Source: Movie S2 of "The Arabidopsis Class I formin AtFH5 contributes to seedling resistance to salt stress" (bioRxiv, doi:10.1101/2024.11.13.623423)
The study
The authors tag AtFH5, a Class I transmembrane formin (a family of proteins that organise the cytoskeleton), with GFP in Arabidopsis thaliana, look at where it sits in seedling roots and inside cells, and test its role under salt stress.

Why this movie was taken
It is part of the basic description of where AtFH5-GFP is inside root cap cells. A living seedling root was stained for 5 min with FM4-64, a dye that enters cells by endocytosis and labels in sequence the plasma membrane, early endosomes, late endosomes and vacuolar membranes. The related figure uses seedlings expressing AtFH5-GFP from its native promoter, imaged by spinning disc confocal; the movie legend does not repeat these details. Left panel: GFP in grayscale; middle: FM4-64 in grayscale; right: merge, GFP green and FM4-64 magenta. No drug or salt treatment is mentioned. The printed clock runs from 00:00 to 04:29 min (read as min:s). Scale bar 10 µm.

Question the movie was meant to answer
Where is AtFH5-GFP in root cap cells over time, and how does its distribution relate to that of FM4-64?

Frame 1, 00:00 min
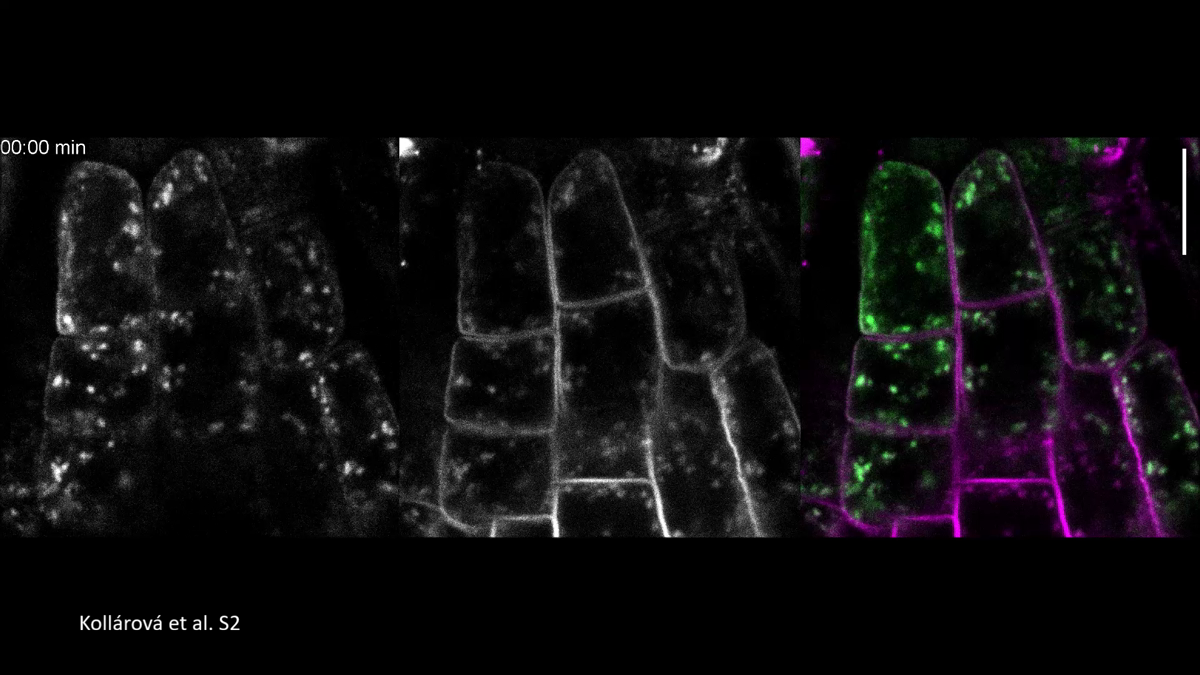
These are living root cap cells, the layered sheath over the root tip whose outer cells mature and are shed. They carry AtFH5-GFP, a Class I formin. Such formins span the membrane and, as known from other work, nucleate and elongate actin filaments with their cytosolic FH1 and FH2 domains (PMC4307232). As a membrane protein, AtFH5 should be made in the ER and then travel through the Golgi and post-Golgi compartments, possibly reaching the plasma membrane and being recycled from it. FM4-64 marks the opposite route, inward from the cell surface, so any compartment carrying both has received endocytosed membrane.

Endocytosis has already begun: FM4-64 is strongest at the plasma membranes, but fainter dye-positive bodies lie inside the cells and no vacuolar membrane is clearly outlined. AtFH5-GFP sits mainly on bodies in the peripheral cytoplasm around dark interiors, probably vacuoles. It is weak at walls shared between cells, though a thin outline follows the free outer edges. In most cells nearly every AtFH5 body has a matching dye body, suggesting early endosomes/trans-Golgi network or later endosomes. The brightest distal cell, with a wavy band along its outer side and a clump in its basal outer corner, shows less dye per AtFH5, and about a third of its bodies have no resolvable dye; these could be Golgi or compartments the dye has not reached. AtFH5 level differs between cells: the lower central cells have dye-positive bodies but little GFP.

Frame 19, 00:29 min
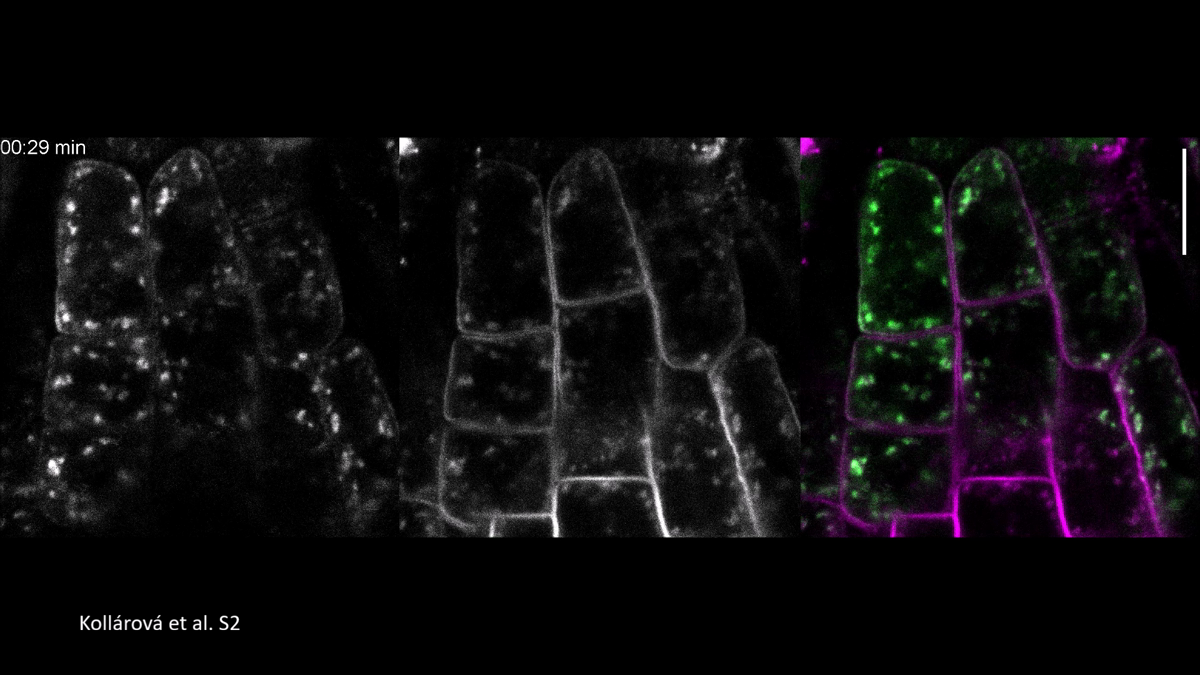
The AtFH5 bodies are mobile: within one 29 s step they have rearranged in most cells, while the cell outlines marked by FM4-64 have moved together by only about 0.2 µm, too little to explain the change. In the distal cell with the strongest AtFH5-GFP, the wavy band along the outer side now appears as separate bodies, so it was probably organelles in thin cortical cytoplasm; the faint outline outside it remains, and so does the clump in the basal outer corner. In the central cell, the group of bodies beneath the upper cross-wall has thinned. Myosin-driven transport along actin, known to move Golgi and endomembrane vesicles in plant cells (PMC3432474), is the likely motor, but the interval is too long to follow individual paths, and some bodies may simply have left the focal plane.

Bodies carrying both AtFH5 and FM4-64 remain beside the side wall of the central cell, which fits a lasting endosomal or trans-Golgi identity better than chance overlap. FM4-64 still does not outline vacuolar membranes, so the dye has not visibly progressed to that stage.

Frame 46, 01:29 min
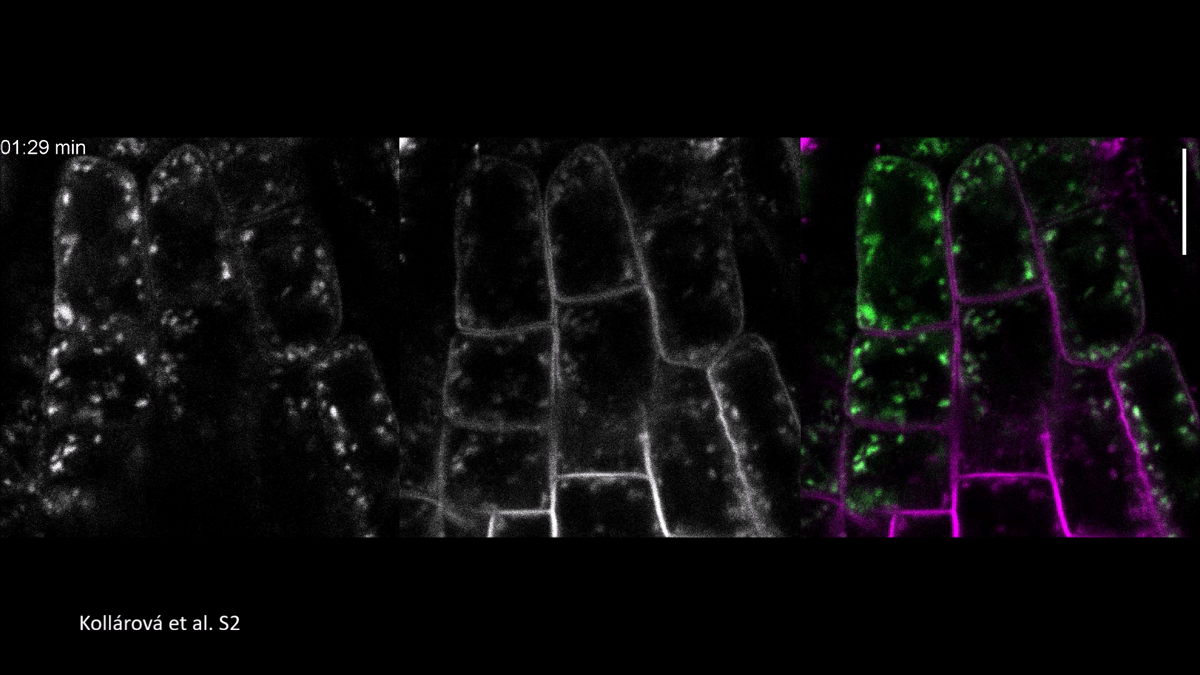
The central cell shows AtFH5 and FM4-64 redistributing together. Over this minute, a loose group of bodies has gathered again beneath its upper cross-wall, where an earlier group had thinned, while the group along its side wall has kept its place with its members rearranged; nearly all carry both signals. Such matched rearrangement supports true sharing of compartments, probably trans-Golgi network/early endosomes, more strongly than static overlap. A similar mixed row now lies along the base of the neighbouring distal cell, beside the cell junction.

In the lowest outer cell, AtFH5 bodies lined up obliquely across the interior midway through the interval, with a matching line of dye, then partly broke out of line. They probably occupied a cytoplasmic strand crossing or skirting the vacuole, where actin cables commonly carry organelles; actin itself is not labelled here. The brightest distal cell keeps its AtFH5 clump at the basal outer corner while most of its other bodies move, so this site is persistently occupied, either by grouped organelles or by one larger compartment. The clump and most bodies in this cell do carry FM4-64, though generally with less dye per AtFH5 than elsewhere, as expected if its cells simply hold more AtFH5 per compartment or take up less dye. FM4-64 still outlines no vacuole.

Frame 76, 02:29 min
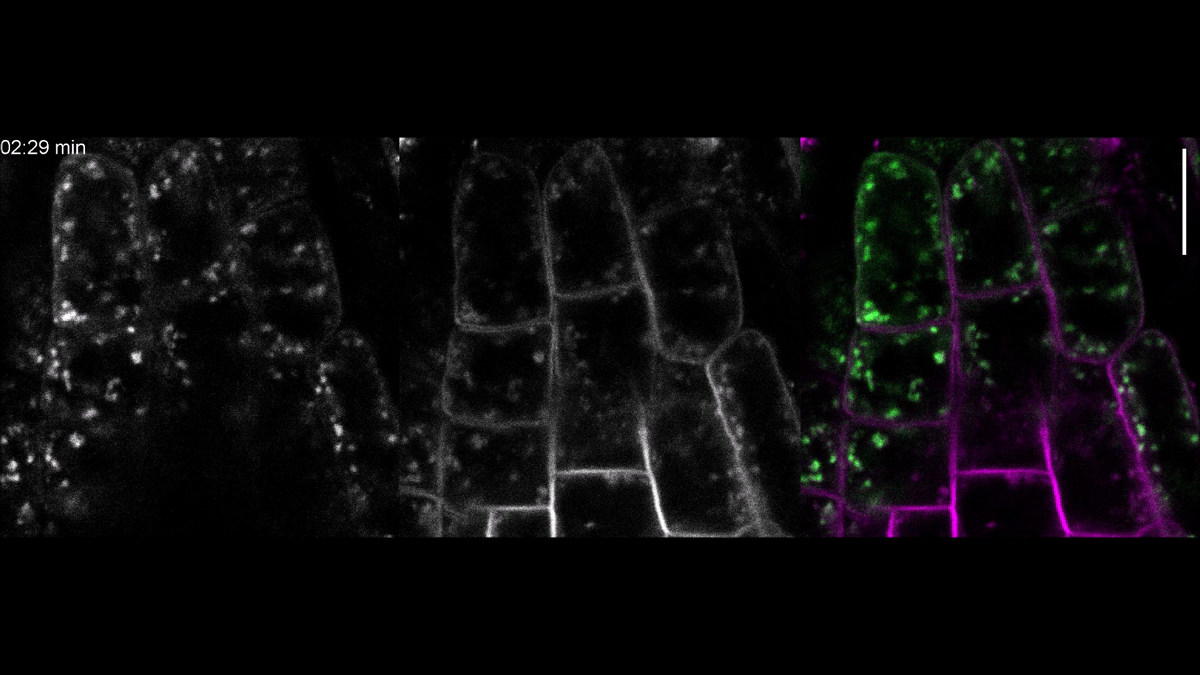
AtFH5 compartments keep regrouping, and some pause while others move. In the second cell of the outer file, one AtFH5 body stays beside the inner side wall throughout the minute, where one has been since 00:29, and carries FM4-64, so it has received endocytosed membrane. A loose, faint group in the middle of the same cell, also present since 00:29, tightens into a hooked chain that appears in the dye channel too. The shared-compartment pattern therefore holds for moving and stationary bodies alike. Stop-and-go behaviour is typical of plant Golgi in other work; here, tethering or local loss of an actin track could explain the pause.

The basal corner clump in the brightest distal cell now spreads along the cross-wall as several bodies, favouring grouped organelles over one large compartment. In the central cell, the group beneath the upper cross-wall has largely left it, while mixed bodies remain along the side wall. In the distal cell on the other flank, bodies now cross the interior, probably in a cytoplasmic strand. FM4-64 still outlines no vacuole, so AtFH5 and dye overlap at an endosomal stage, not visibly at the tonoplast.

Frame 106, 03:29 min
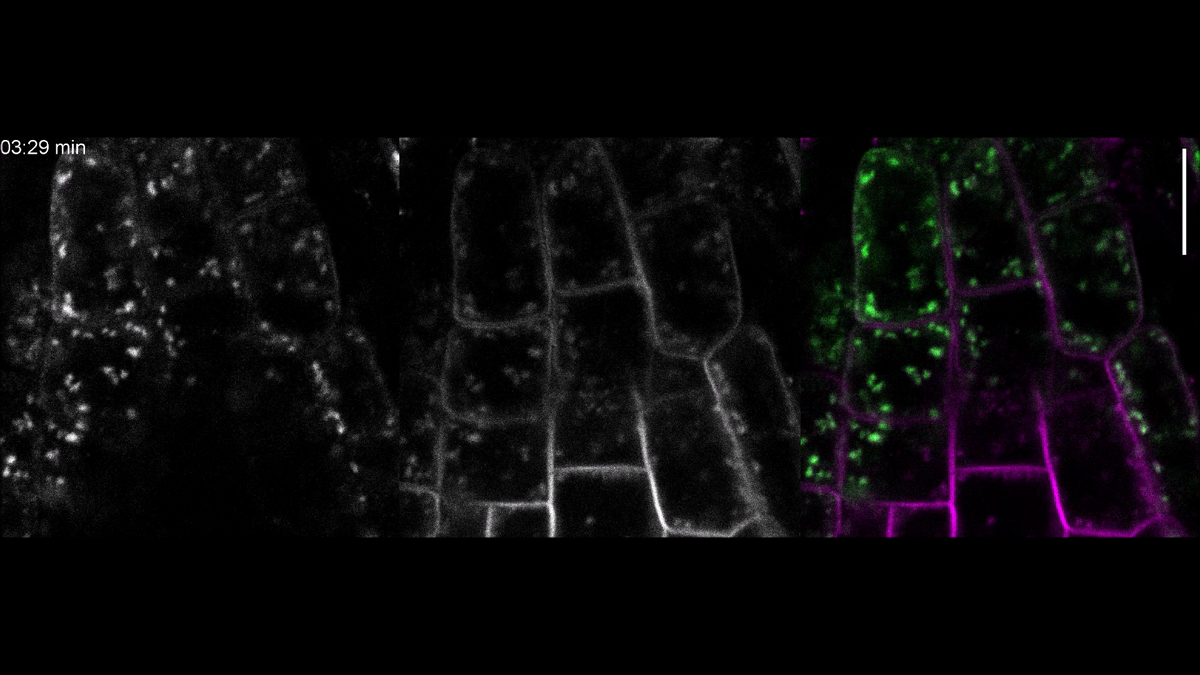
AtFH5 compartments gather again against a cross-wall in the second cell of the outer file: within the first half minute a row of bodies forms just beneath its upper wall, where one had also lain at 00:00, and it is still there at the end. Directly above, the brightest distal cell keeps its basal corner group and regains a second cluster at the inner end of the same wall. Cortical actin may be delivering or holding organelles there. However, all cell outlines are creeping toward the root tip by about 0.3 µm per minute, and bodies of a neighbouring cell are coming into view outside the outer file, so the focal plane is changing and may have brought some bodies into view.

The hooked chain persists for half a minute, then opens into separate bodies that still have matching FM4-64 signal. It was therefore probably several clustered TGN/early endosomes. The body by the inner side wall has moved only about 0.3 µm relative to the cell outlines, which suggests sustained tethering. In the flanking distal cell, the line of bodies across the interior has largely broken up. No vacuolar membrane is outlined by dye, and AtFH5 remains mainly on mobile compartments.

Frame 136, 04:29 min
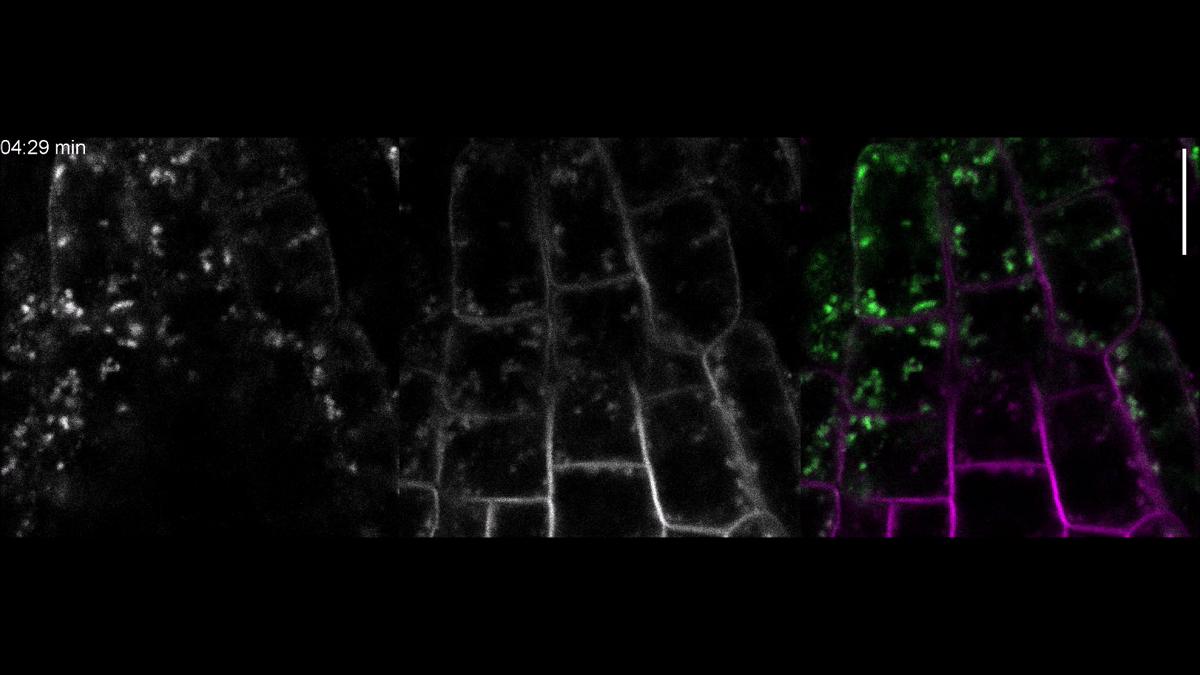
AtFH5 compartments keep changing places, but some sites remain occupied. In the second cell of the outer file, the row under the upper cross-wall thins within the first half minute, and bodies then group at its inner corner. Cross-wall gathering is therefore transient here. At the nearby side-wall site the round body gives way to a short oblique rod about 1.5 µm long, also dye-positive: the tethered compartment may have stretched or been joined by a second, or another may have replaced it. Farther down, bodies with matching FM4-64 signal cluster into loops, probably grouped TGN/early endosomes.

In the brightest distal cell, the basal corner group persists, while the inner cluster becomes a short rod along the wall, either aligned organelles or one elongated compartment. The central cell loses much of its side-wall row. Departure from focus is a likely reason as well as dispersal, because the plane is still shifting: a neighbouring cell outside the outer file is now filled with AtFH5 bodies that were not in view at the start.

To the end, FM4-64 outlines no vacuole, and the lower central cells contain dye-positive bodies with little AtFH5. Endocytosis there evidently does not require abundant AtFH5. A faint AtFH5 outline remains at the distal outer edges, so a small plasma-membrane pool is plausible beside the dominant mobile endosomal one.

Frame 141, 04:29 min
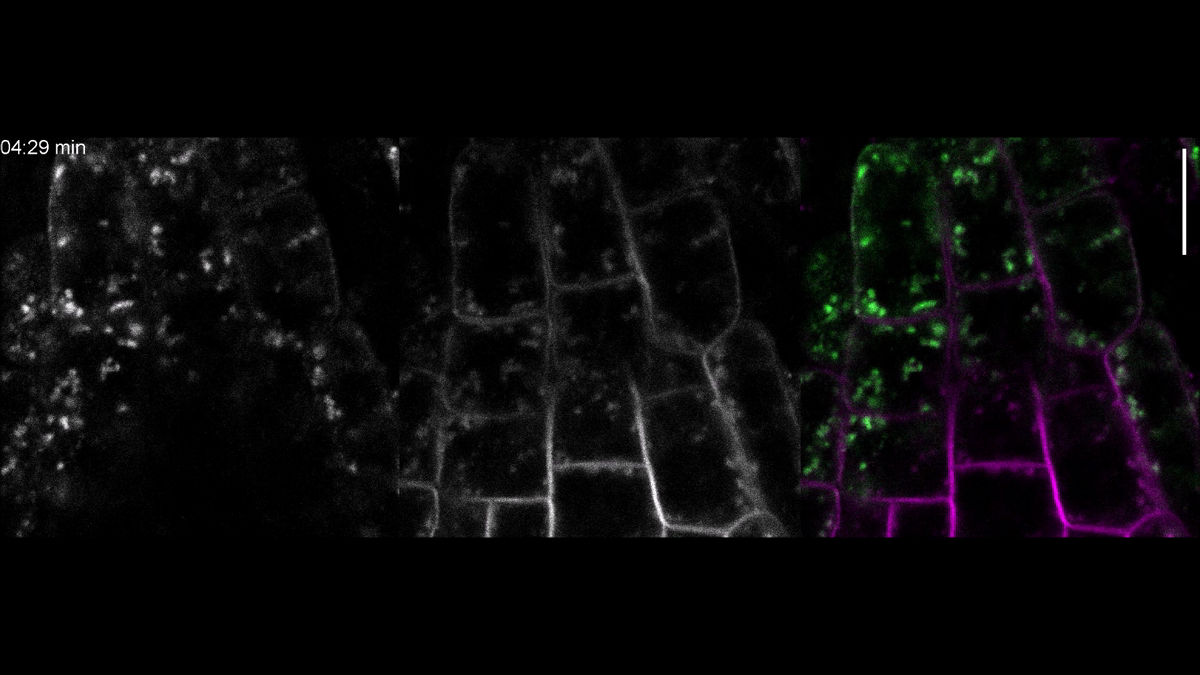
The AtFH5 compartments show no further movement because the clock still reads 04:29: this is the same moment held on screen, so the stillness does not mean that transport has stopped.

The held view does sharpen one contrast, which lies between cells more than between compartments. Bodies lining the side wall of the outer flanking cell carry both AtFH5 and FM4-64, as expected of TGN/early endosomes that have received endocytosed membrane. The short rod in the brightest distal cell is dominated by AtFH5 but has a weaker dye rod of the same shape, at the low dye-to-AtFH5 ratio usual for that cell, so it too has probably received endocytosed membrane. In the lower central cells, dye-positive bodies beside the cross-wall lack visible AtFH5, probably because these cells express little of it. AtFH5 therefore appears to occupy most dye-labelled endosomes in the cells that express it and few where it is scarce. Shared signal at this resolution cannot separate TGN from later endosomes without a compartment marker.

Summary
Root cap cells keep AtFH5, a membrane-spanning formin, mainly on mobile compartments in peripheral cytoplasm and strands around dark, probably vacuolar, interiors. FM4-64 enters from the plasma membrane, so compartments carrying both signals have received endocytosed membrane. Such bodies were already present at 00:00. Within 30 s steps most bodies changed place. By 01:29, AtFH5 and dye had rearranged together in the central cell. In the second cell of the outer file, a loose double-positive group tightened into a hooked chain at 02:29, opened at 03:29 and clustered into loops again by 03:59. A body beside that cell's side wall stayed from 00:29 to 03:29, then gave way to a short rod. Bodies gathered and dispersed along cross-walls, while a clump in the basal outer corner of the brightest distal cell was present throughout. Cell outlines crept about 1.5 µm toward the tip over the movie and the plane changed steadily, bringing a neighbouring cell into view, so some appearances and losses may be focal. Myosin-driven transport on actin, known from other plant cells (PMC3432474), probably moves these bodies. FM4-64 never clearly outlined a vacuole. There are ten time points, each held; the final repeat adds no time.

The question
The movie answers partly. AtFH5-GFP stays mostly on mobile cytoplasmic bodies from 00:00 to 04:29, whereas FM4-64 is strongest at plasma membranes and also labels internal bodies. In the AtFH5-expressing cells overlap is the rule: about nine in ten AtFH5 bodies carry dye, and about eight in ten in the brightest distal cell, where dye is weaker relative to AtFH5. Scoring the same positions against dye images from other times gives only one or two in ten, so chance overlap is unlikely. Bleed-through is an unlikely explanation, because the ratio varies widely between bodies and some bright AtFH5 bodies have no dye, while strongly dyed inner walls show no AtFH5. Dye-only bodies lie mainly where AtFH5 is scarce, in the lower central cells. The overlap probably represents TGN/early endosomes, but without compartment markers the movie cannot exclude later endosomes, nor identify the minority of AtFH5 bodies without dye. Golgi is possible for these, although in the authors' tobacco leaf movie most AtFH5 bodies are separate from, often beside, a Golgi marker. A faint outline at free outer edges suggests a small plasma-membrane pool.

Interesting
First, AtFH5 abundance differs between cells: distal and outer cells carry much more than the lower central cells, which still contain dye-positive bodies. AtFH5 may rise as cap cells mature. The difference is clear, its cause is not, and depth may contribute, since AtFH5 faded further there as the plane shifted. Quantify a transcriptional reporter and the protein across cap layers, and measure dye uptake in mutants.

Second, a faint AtFH5 outline follows free outer edges throughout and is weak on shared walls despite strong FM4-64 there. This could mean polar delivery or retention. My confidence is low, because thin cortical cytoplasm or autofluorescence could mimic it. Test with plasmolysis, unlabelled controls and photobleaching recovery.

Third, AtFH5 bodies gather transiently, and at the same cross-walls more than once, while a corner and a side-wall site remain occupied. Local actin could capture or tether them, perhaps with AtFH5 helping to build it. The grouping is fairly certain, the tethering moderately so, and AtFH5's role is speculative. Test with faster volumetric imaging, an actin marker, latrunculin B, and endosome tracking in mutants.

